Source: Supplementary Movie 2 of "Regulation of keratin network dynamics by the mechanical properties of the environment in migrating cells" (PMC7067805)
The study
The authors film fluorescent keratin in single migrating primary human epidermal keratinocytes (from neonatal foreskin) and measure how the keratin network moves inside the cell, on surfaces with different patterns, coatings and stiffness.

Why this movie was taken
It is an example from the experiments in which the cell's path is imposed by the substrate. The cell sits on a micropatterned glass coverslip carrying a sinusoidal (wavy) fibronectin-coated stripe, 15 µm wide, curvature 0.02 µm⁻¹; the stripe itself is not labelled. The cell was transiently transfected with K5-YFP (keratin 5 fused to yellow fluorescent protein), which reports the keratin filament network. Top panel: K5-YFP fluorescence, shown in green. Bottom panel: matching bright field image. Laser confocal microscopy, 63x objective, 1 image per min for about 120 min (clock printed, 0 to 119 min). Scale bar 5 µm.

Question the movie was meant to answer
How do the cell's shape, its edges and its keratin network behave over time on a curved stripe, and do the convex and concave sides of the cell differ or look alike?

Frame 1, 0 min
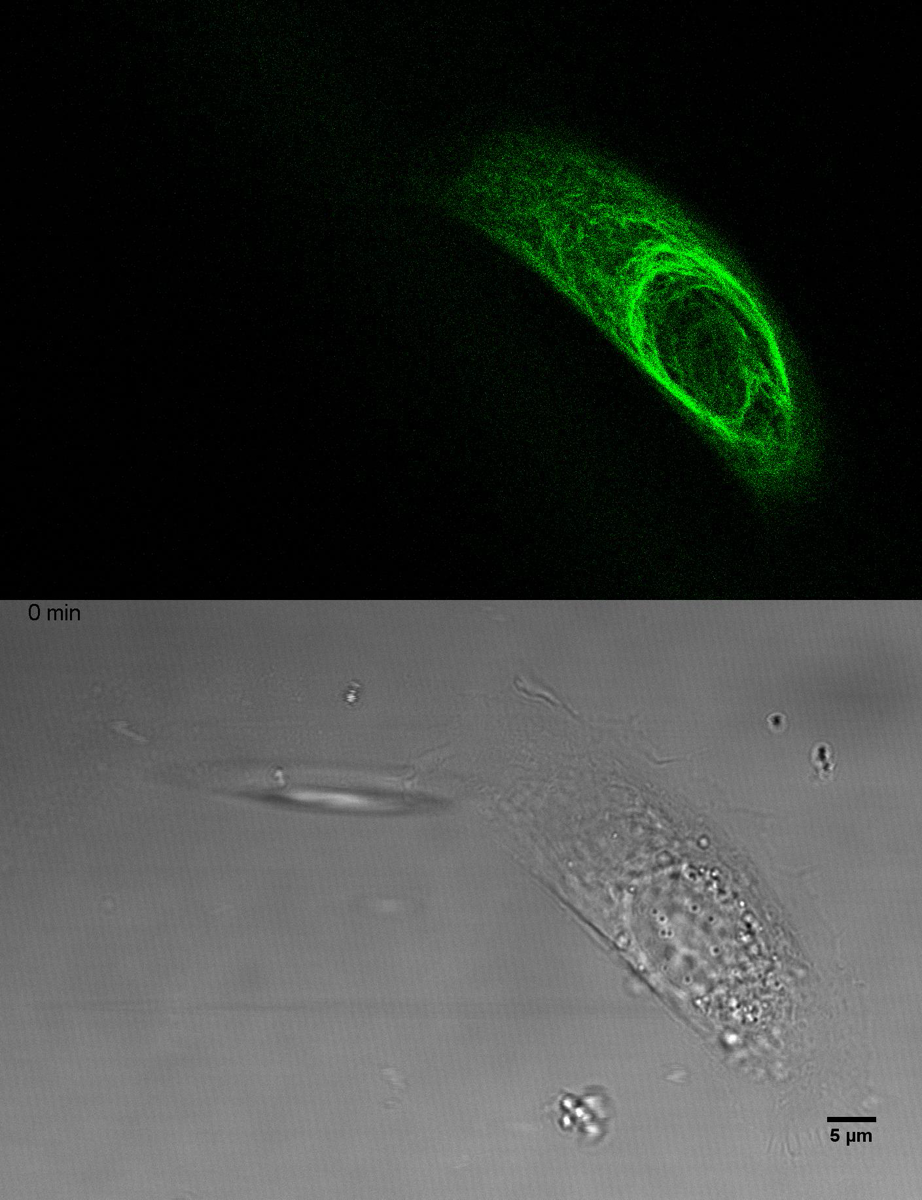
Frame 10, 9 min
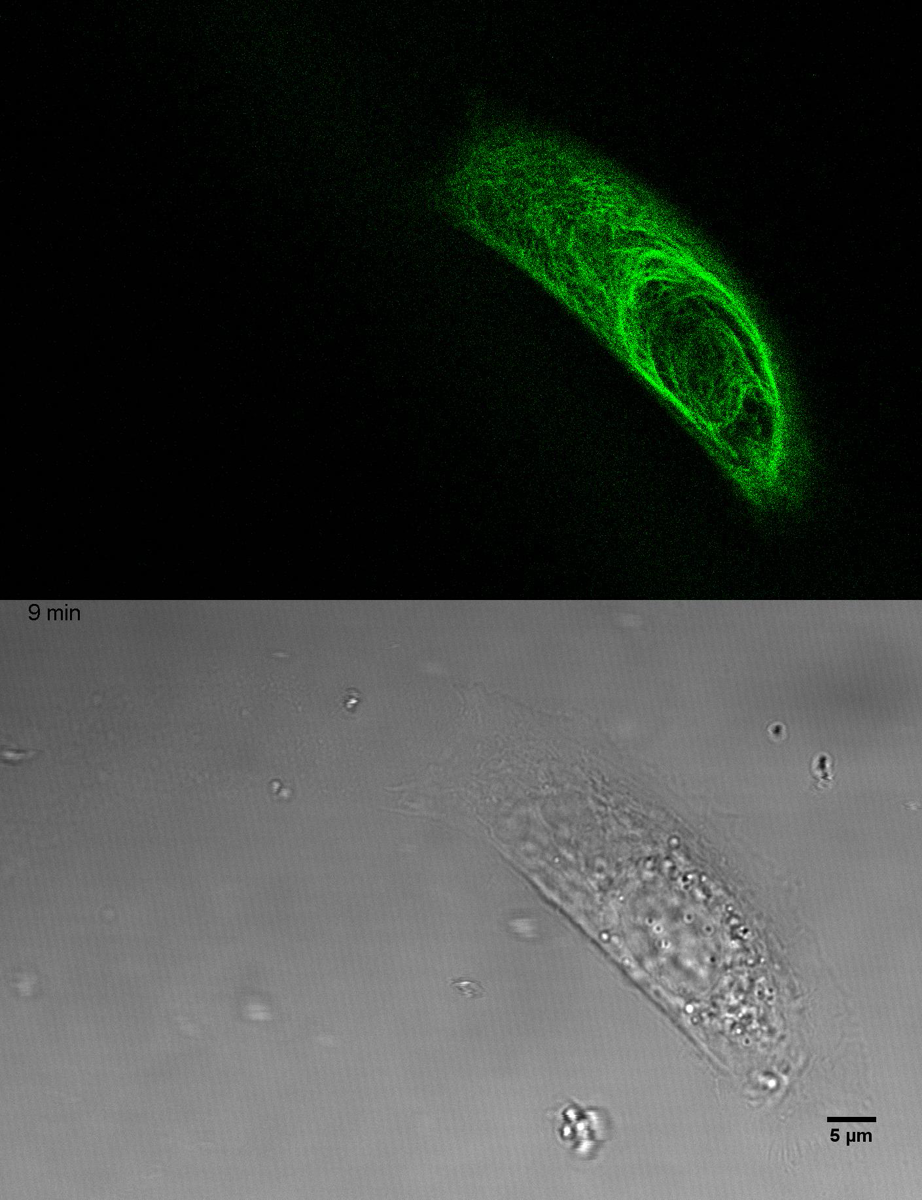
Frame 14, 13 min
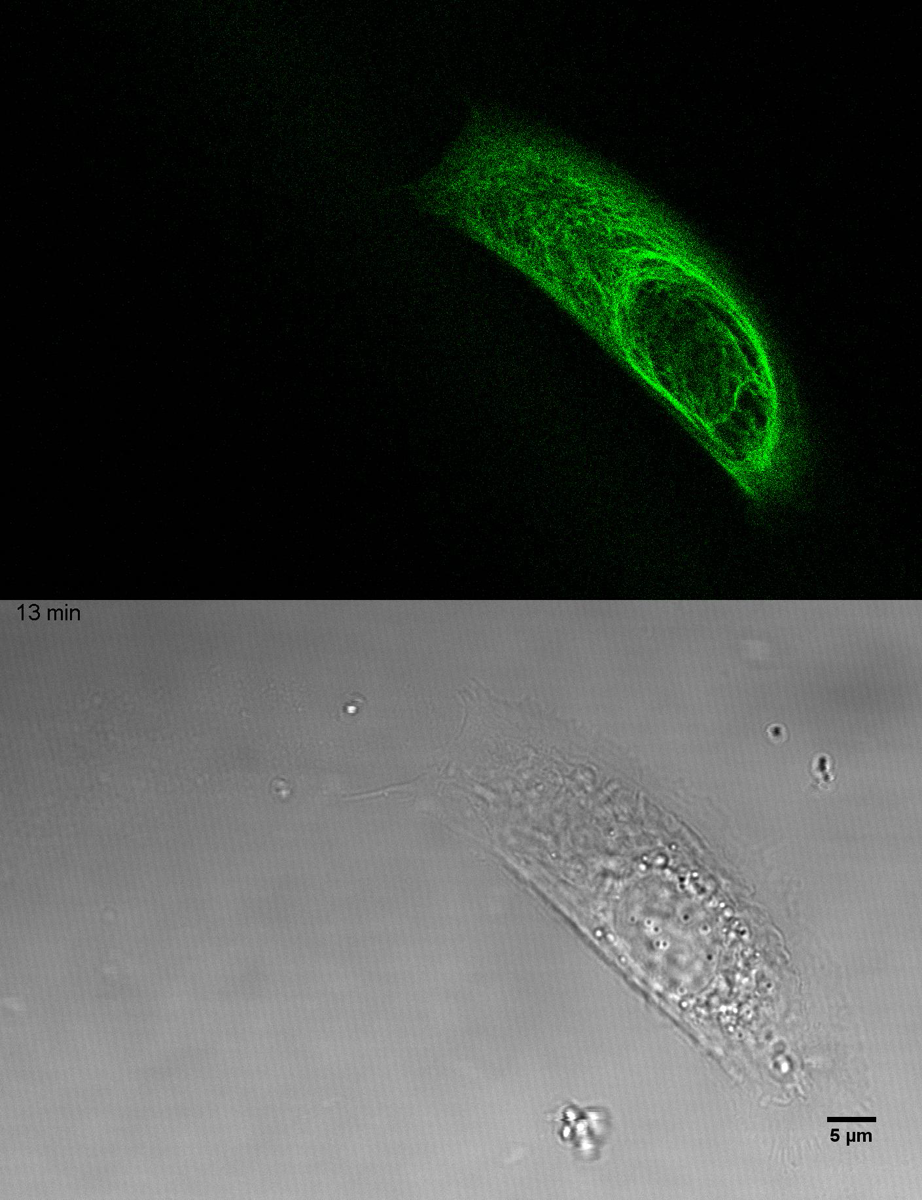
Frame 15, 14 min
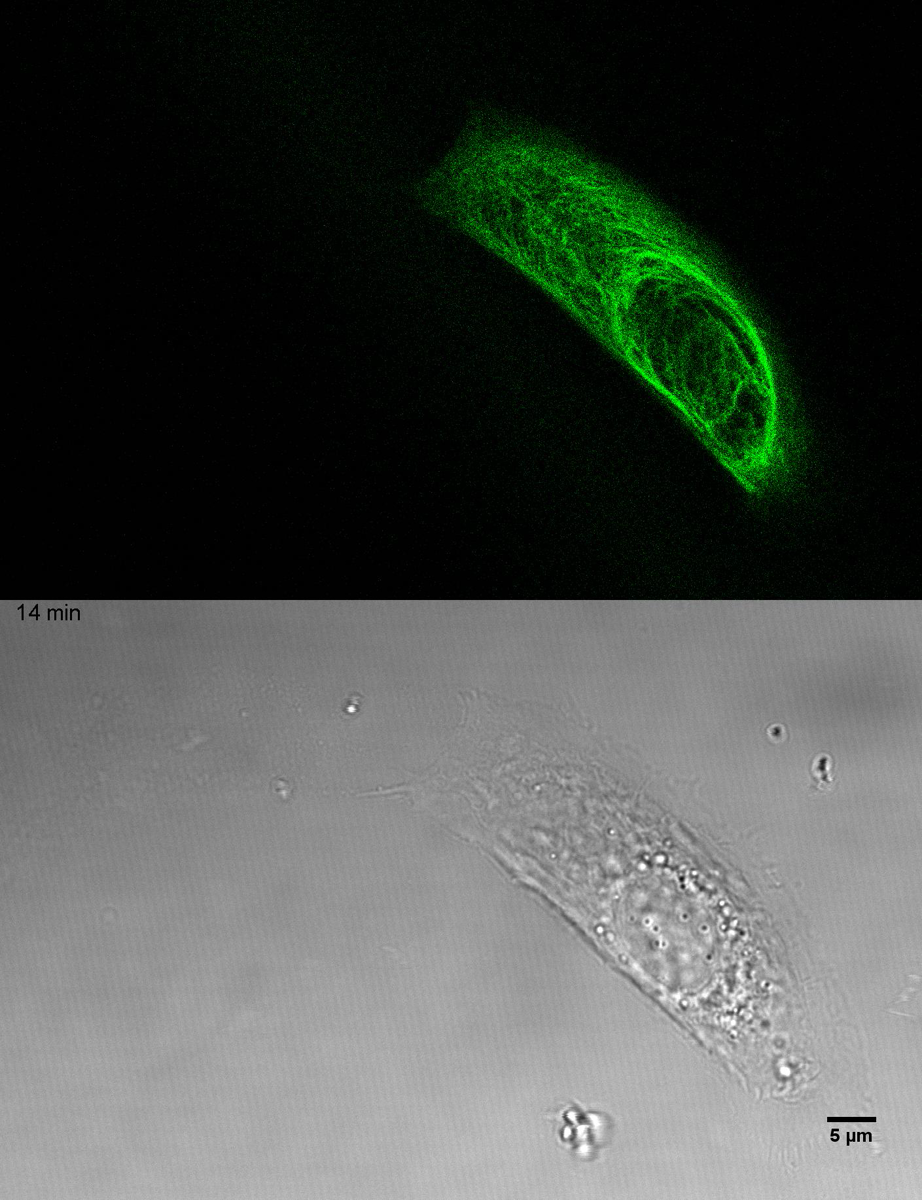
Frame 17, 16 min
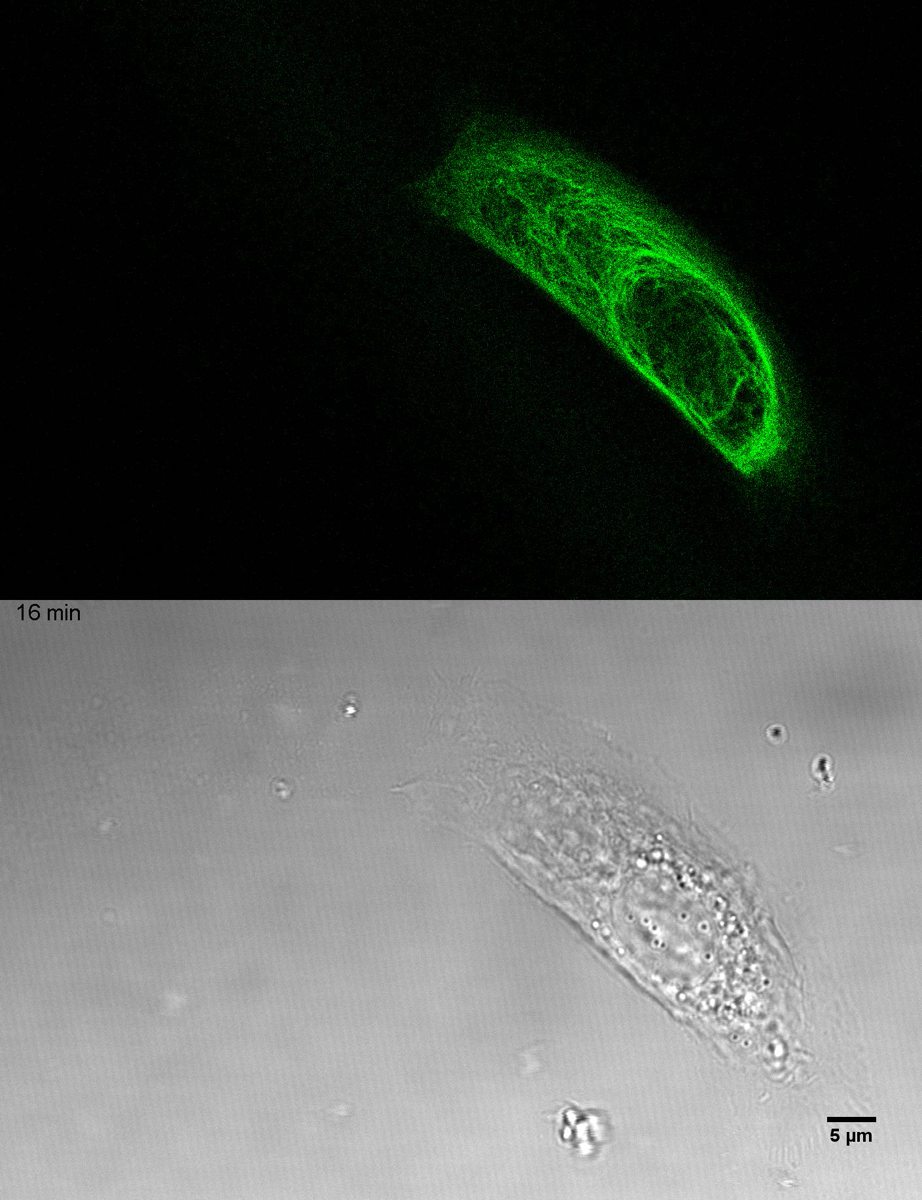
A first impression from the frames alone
Granular organelles gather on the convex side while the nucleus lies close to the concave edge. Seen: refractile granules lie mainly between the nucleus and the convex flank at first. By about frames 89–120 they form a crescent around the front, convex side and rear of the nucleus, with few on the concave side, where the nucleus sits near the bold edge. Inference: the bend may impose an organelle asymmetry as well as edge and keratin differences. A nucleus pressed toward the concave edge could leave little room for vesicles and keratin there, which would also help explain the late loss of the concave bundle. The identity of the granules is unknown.

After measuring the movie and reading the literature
Nucleus nearer the inner edge on bends
In the two skin cells shown on a bent sticky track (one film, one still), the nucleus lies nearer the inner, concave edge; in the filmed cell the granules lie mostly on the outer side, largely because that side has more room.

What could not be tested comes first. The filmed cell meets no inflection, the authors' other cells are not supplied, and nothing labels the granules, actin, microtubules or centrosome. The cause is therefore untested.

A keratinocyte on a bent fibronectin stripe has two different flanks: a curved, ruffling convex margin and a smooth, nearly straight concave margin. Its nucleus is not in the middle. Measured across the cell, it lies at about 0.36-0.41 of the width from the concave edge (5.5-6.2 um versus 9.0-9.8 um) throughout 120 min. Marking error is about 0.03, so the small late drift is not secure. The straight-stripe movie, measured alike, gives 0.50-0.52. In print, the one other bent-stripe cell (Fig. S6A) has its nucleus against the concave edge, and the straight-stripe cells of Figs S6B and 5A have it roughly central by eye. The count is thus 2 of 2 bent cells against 0 of 2-3 straight cells: consistent, but two cells would agree by chance one time in four.

The granules look lopsided chiefly because the nucleus is. Beside it, refractile material is 3.6 times more abundant on the convex flank early and 7 times late, but that flank has 2.7 to 4.8 times the area. Per area the excess is 1.3-1.5, close to the 1.2-1.4 seen between the flanks of the straight-stripe cell. Against a real convex preference, spot density in frames 31-60 was slightly higher on the concave side, and all spots together are centred on the midline. The late crescent is real; it is mainly a gain at the front, some of which may be focus.

The first reader also linked a crowding nucleus to late loss of the concave keratin bundle. The bundle is lost (159 to 65, versus 162 to 134 convex), but the nucleus was nearly as close while the bundle was strong. Distance and rim keratin do not correlate, and the detrended correlation has the wrong sign. I drop that link.

The likeliest reading is known biology: on adhesive patterns the nucleus shifts toward free edges (review), and the concave bridge is probably such an edge. That this acts here is inference. Chirality or chance remains possible. A study of epithelial gaps found lysosomes closer to concave edges, opposite to active convex sorting.

The authors describe this nucleus as shifted backward and report convex/concave margin and keratin-flow differences, but I found no mention of the lateral offset or granules, visible in Fig. 4B. What remains new is one measured case, plus one still, of a known kind.

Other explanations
1) Chance or idiosyncrasy of these cells. For: n = 2 bent, one by eye. Against: steady through 120 frames; straight cells central. About 20%.
2) Left-right chirality. The filmed cell heads left with the concave side below, so its offset is also to its own left; S6A has no known direction of travel. Not excluded, about 10%.
3) Focus or halo artefact. Mean keratin falls 72 -> 46 and the nuclear view changes; the bright concave halo can hide or mimic granules. About 5% for the offset, about 40% for part of the granule time trend.
4) Active sorting of granules to the convex side, on top of the nuclear offset (not exclusive with the above). For: refractile density 1.3-1.5 higher; few late concave spots. Against: similar flank difference without a bend; concave spot density equal or higher in frames 31-60; spots centred on the midline. About 15%.

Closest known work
Nearest: PMC7348834 (opened), a review describing RPE cells on crossbow, X, Pi and K patterns: centrosome at the centroid, nucleus shifted toward free, non-adhesive edges. Same: nucleus toward the free edge. Left as new: a moving keratinocyte on a bent track, offset held for 2 h, with granules beside it. The primary paper was not found by search and not opened.
PMC12527913 (opened): MDCK gap edges; lysosomes, Golgi and ER lie closer to concave than convex edges. Same: edge curvature changes organelle position. Differs: leading edges of a sheet; the direction is opposite to the first reader's granule idea.
PMC10942803 (opened): C2C12 organelle asymmetry through chirality, a possible confound.
PMC11094012 (opened): review; rearward nuclei, lysosomes moved toward the MTOC.
PMC6116198 (opened): vesicles on micropatterns; no curvature test in the passages read.
PMC6162274 (not opened): curvotaxis on 3D surfaces.

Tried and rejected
Nuclear crowding as cause of the concave bundle loss: not supported. Strong convex granule bias: mostly removed by area normalisation. Spot detector saturates in texture, so refractile area was added. A faint fixed fluorescent band in averaged frames is unidentified and unused; the stripe itself is therefore not located in this movie, and convex/concave rests on cell shape and the legend. Circle fits to the concave margin after frame 90 were unstable (R 15-17 um). Rim-averaged keratin missed the inward convex bundle; transverse profiles replaced it.

